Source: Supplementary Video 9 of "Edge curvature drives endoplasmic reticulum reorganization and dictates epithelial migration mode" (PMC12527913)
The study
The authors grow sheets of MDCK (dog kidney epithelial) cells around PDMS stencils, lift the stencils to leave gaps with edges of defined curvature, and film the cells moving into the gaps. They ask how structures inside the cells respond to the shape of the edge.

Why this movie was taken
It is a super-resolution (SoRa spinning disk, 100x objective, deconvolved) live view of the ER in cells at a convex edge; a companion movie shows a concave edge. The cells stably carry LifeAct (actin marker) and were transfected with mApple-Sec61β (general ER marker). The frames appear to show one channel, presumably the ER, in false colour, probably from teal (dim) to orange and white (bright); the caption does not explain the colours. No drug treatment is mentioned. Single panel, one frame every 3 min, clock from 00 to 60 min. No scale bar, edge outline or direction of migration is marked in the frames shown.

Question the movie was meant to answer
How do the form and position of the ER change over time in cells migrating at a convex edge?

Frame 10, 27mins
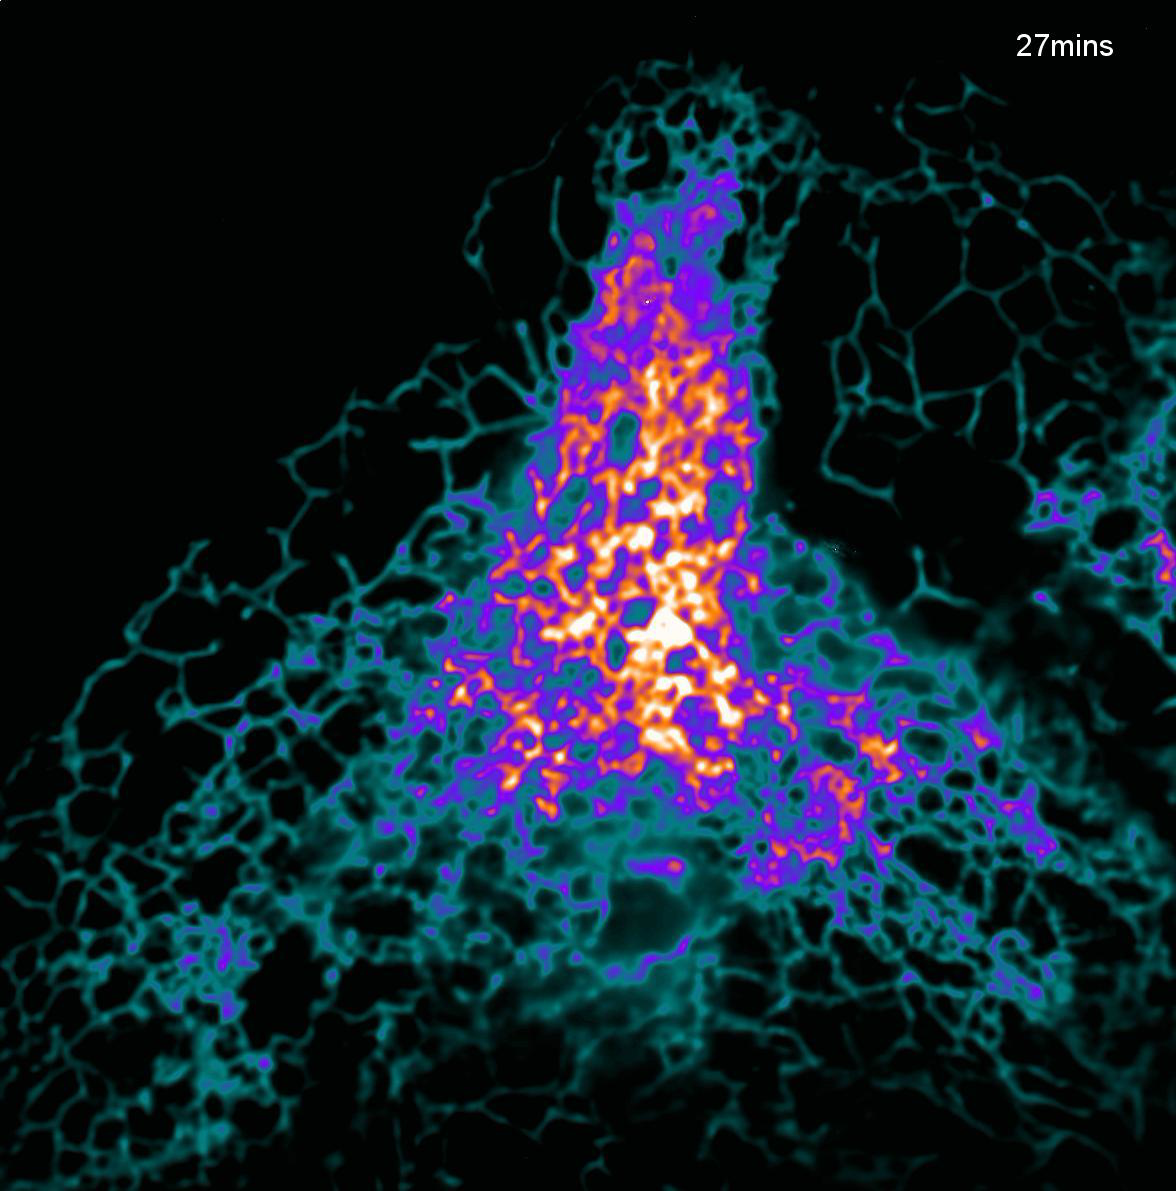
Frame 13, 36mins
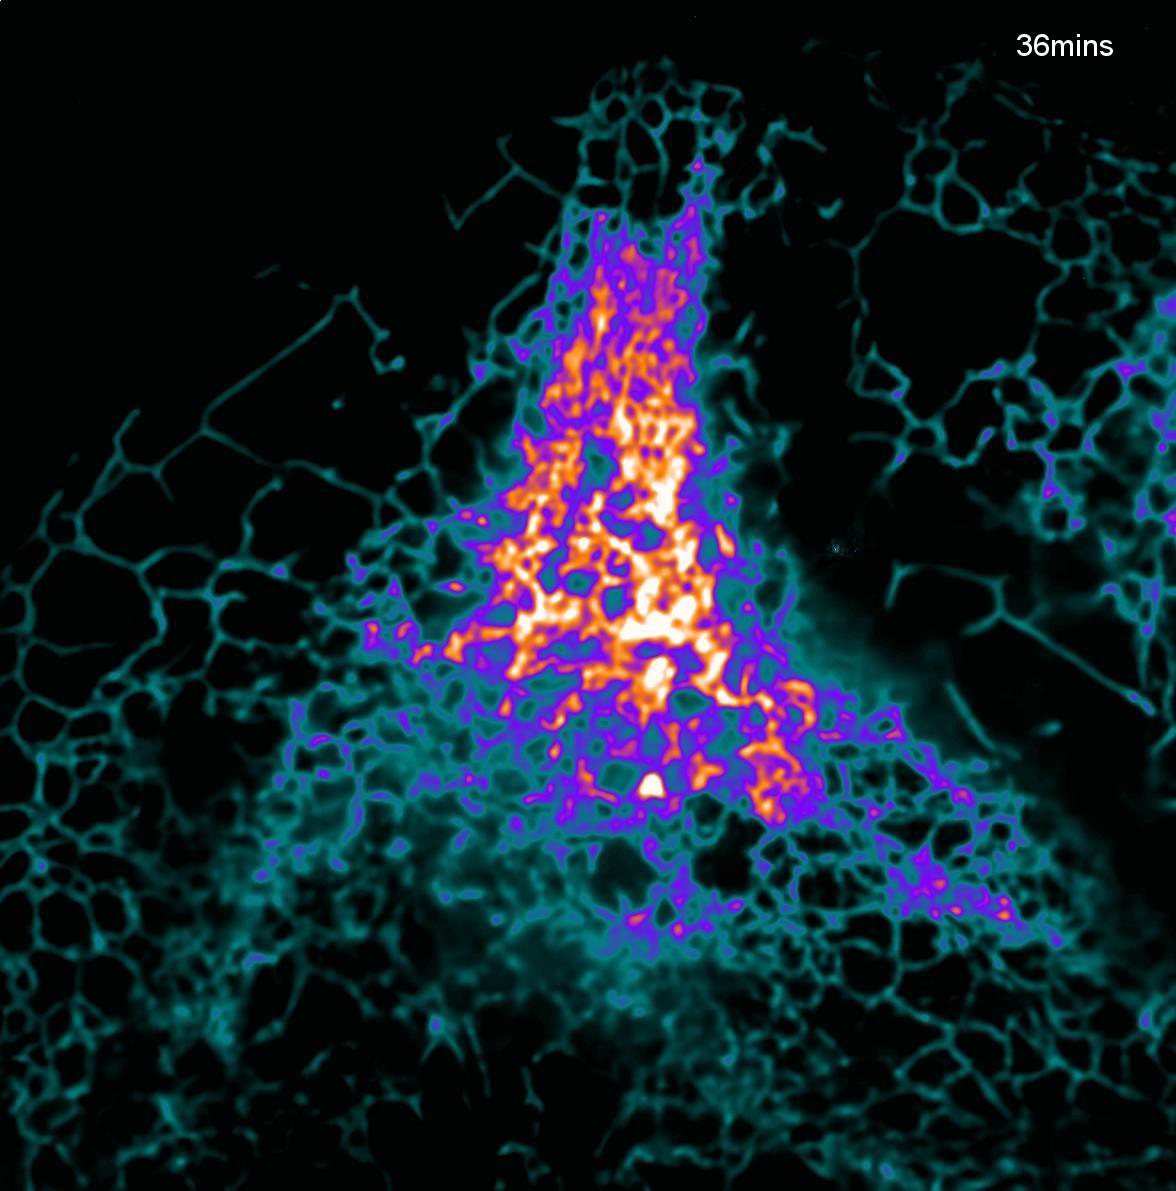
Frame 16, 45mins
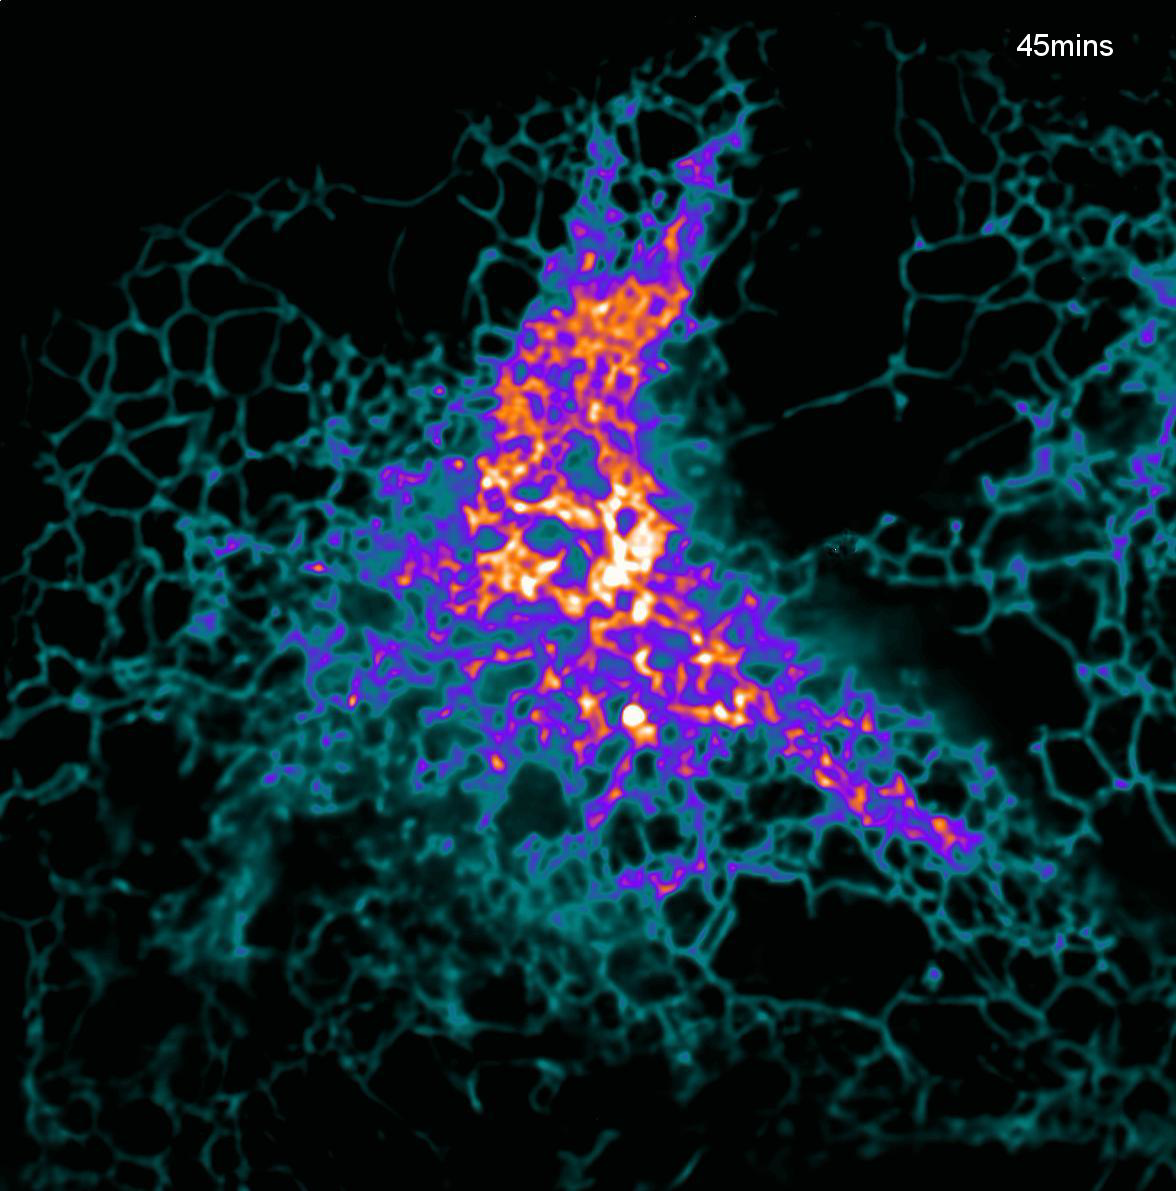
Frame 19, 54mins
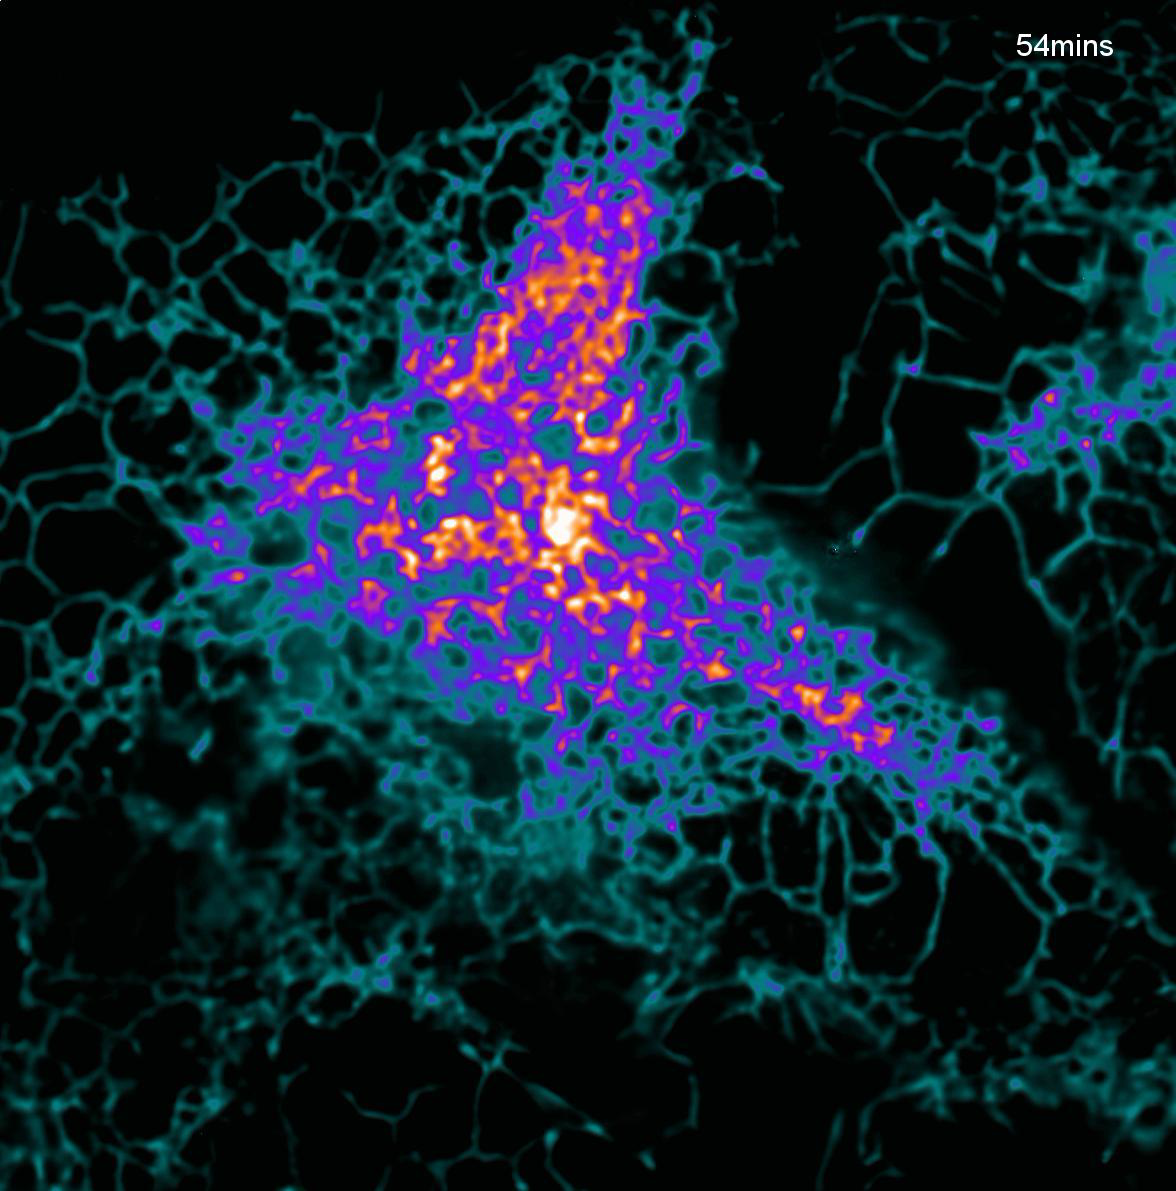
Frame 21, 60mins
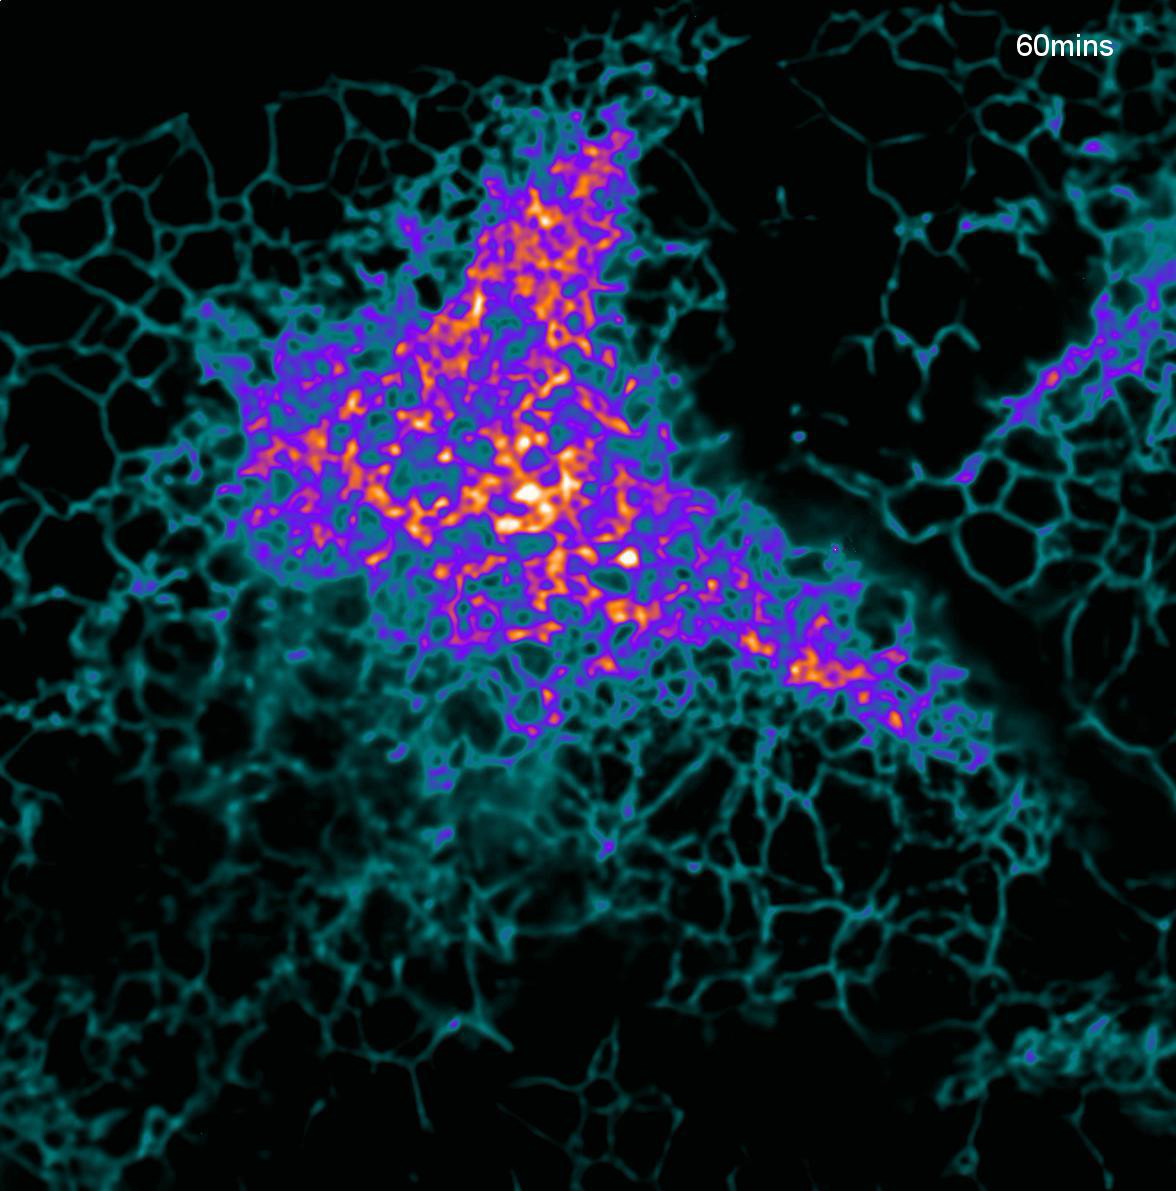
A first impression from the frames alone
Dense ER may enter the spread flank through an early pioneer strand, not as one broad late wave. The frames show a conspicuous dense strand projecting from the core into the flank at 33 min and similar projections at 36-42 min. These occupy neighbouring positions that shift outward and toward the tip. Many arms follow by 48-54 min and merge into a rounded lobe by 60 min. The main gain in dense area is late (45-54 min), but its site may be set about 12 min earlier. Thin polygonal mesh already covers this flank, so the entry point is not explained by where tubules are available. Inference: the strand may follow a microtubule bundle or a local thickening of cytoplasm, and lateral connections may then fill the ground between arms. Three-minute sampling cannot prove that it is the same strand throughout.

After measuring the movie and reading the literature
Dense ER spreads late over one flank
In the one migrating kidney cell filmed, the dense part of the ER narrowed for about 36 minutes and then spread over one gap-facing flank from about 48 minutes; a spur seen at 33 minutes pulled back before that spread, and it could not be shown to be a first strand that fixed where the ER would go.

This concerns one cell in one movie. The first reader proposed that dense ER enters a flank along an early strand at 33 min, which fixes where a lobe forms by 60 min. What this most needs, a microtubule marker, a volume marker, photoactivation and faster frames, is not in the data. The test I could run, whether the 33 min profile predicts where dense ER is gained later, failed in 0 of 4 ways of aligning the cell, though the test is weak.

The spur and the late lobe are both real. At 33 min a dense ridge points left from the core. Dense flank area then rises mainly from 48 min: 9 thousand pixels at 45 min, 19 at 48 min, 44 at 60 min, and the late rise appears in all four alignments. Brightness loss is small.

The link between them does not hold up. The outline pulls back from 33 to 45 min and jumps outwards by 48 min in four of four alignments. Its steady height is seen in only one of the four. Fine texture matches too poorly to follow any strand. The cell also had dense side arms at 0-18 min.

Overall the largest dense region narrows from 212 to 143 thousand pixels by 39 min and regrows to 176. Relative to the cell, dense ER had covered this flank before, and thinned to a minimum at 36 min, in three of four alignments. In fixed image coordinates it had not: that ground was new as the cell moved. The early decline is also uneven. I therefore read the spur as a corner of a narrowed core, about as likely as not.

The cause is untested. Membrane may have moved from core to flank, or the flank may have thickened or come into focus. Haze between strands rises with the lobe, and in two of three brightness classes it is higher in the flank than in equally bright core at 54-60 min, lower in the third. Thickening therefore stays a serious rival.

The paper uses this cell to show retrograde movement of dense ER at convex edges. Its Extended Data Fig. 5e shows the narrowed core and the 60 min lobe, without comment in the passages I read. The early half fits the paper; the late spread is the only part left as new. Other work shows dense ER can be redistributed through microtubule-binding proteins (PMC8732269), so this is a single case of a known kind. No other movie opened can test it.

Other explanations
1. True pioneer strand that sets the site (about 10%). For: steady height in the spot frame and outgrowth from there at 48 min. Against: pulls back first in 4 of 4 reference frames, predicts the site in 0 of 4, not steady in 3 of 4. No microtubule channel here. Fixed cells in the paper show ER tubules along microtubules, so guidance is plausible in general.

2. Thickening of cytoplasm or focus change brightens the flank (about 30%). For: hole level (10th percentile) in the flank rises from 0.005 to 0.14 while skeleton density barely changes (37 to 45 per thousand px) and skeleton intensity rises 0.30 to 0.49. At matched mean 0.35-0.45 the flank holes are brighter than core holes at 54 and 60 min (0.213 v 0.190; 0.233 v 0.185), and at 0.25-0.35 too (0.125 v 0.102; 0.115 v 0.101). Against: in the densest bin (0.45-0.55) they are slightly darker (0.268 v 0.292; 0.287 v 0.310). Mixed; not separable without a volume marker. An unresolved fine mesh would also raise the hole level.

3. Noise, bleaching or display change alone (about 5%). Against: stable mean and a late rise in 4 of 4 reference frames.

Remaining 5%: other.

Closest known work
Nearest: PMC12527913 (source, opened in part). Same cell; early narrowing fits its retrograde dense ER at convex edges. Left as new: the late spread of dense ER over one gap-facing flank, in 1 cell, visible but not discussed in the passages read.

PMC8732269 (opened by keyword): CLIMP63, kinectin and p180 bind different microtubule populations and set how dense ER is spread or clustered. Same: dense ER can be redistributed and made asymmetric. Differs: U2OS knockouts and starvation; no migrating edge, no time course of a lobe.

PMC9120458 (opened by keyword): wound-edge cells gather ER round the nucleus with a tubule-to-sheet shift after LPA, through Climp-63. Same: ER remodelling at a wound edge. Differs: NIH3T3 and U2OS cells, nuclear positioning.

PMC6314542 (opened by keyword): STED separates sheets with nanoholes from tubular matrices; the dense signal here cannot be assigned to either. No migration.

Abstract only: PMC11236710 (ER-plasma membrane contacts polarised in migrating cells); PMC6019657 (Sec61β binds microtubules; small-tag overexpression bundles ER, an RFP tag does not).

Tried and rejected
- My first reading, that dense ER retreated from and then refilled the same flank, was narrowed: true relative to the cell in 3 of 4 reference frames, false in fixed image coordinates.
- Steady spur site: 1 of 4 reference frames; earlier centroid check agreed.
- Prediction of the gain site from the 33 min profile: 0 of 4. In the spot frame, 24 min (frame 9) reached r = 0.82 with a shift-null share of 0.03, but 27 min did not (0.14), and about 36 frame-by-time tests were made, so no weight is given. The shift test is weak for broad profiles.
- Strand tracking by fine texture: too poor.
- Hole-level test of thickness: mixed.
- Automatic spot tracking failed before about frame 12; replaced by hand-guided positions snapped to the maximum, weak in frames 10-11.
- Arm lists by morphological opening merged with the body in early frames; not used.
- A phase-correlation script crashed; replaced by core correlation (0.61-0.82 between frames).

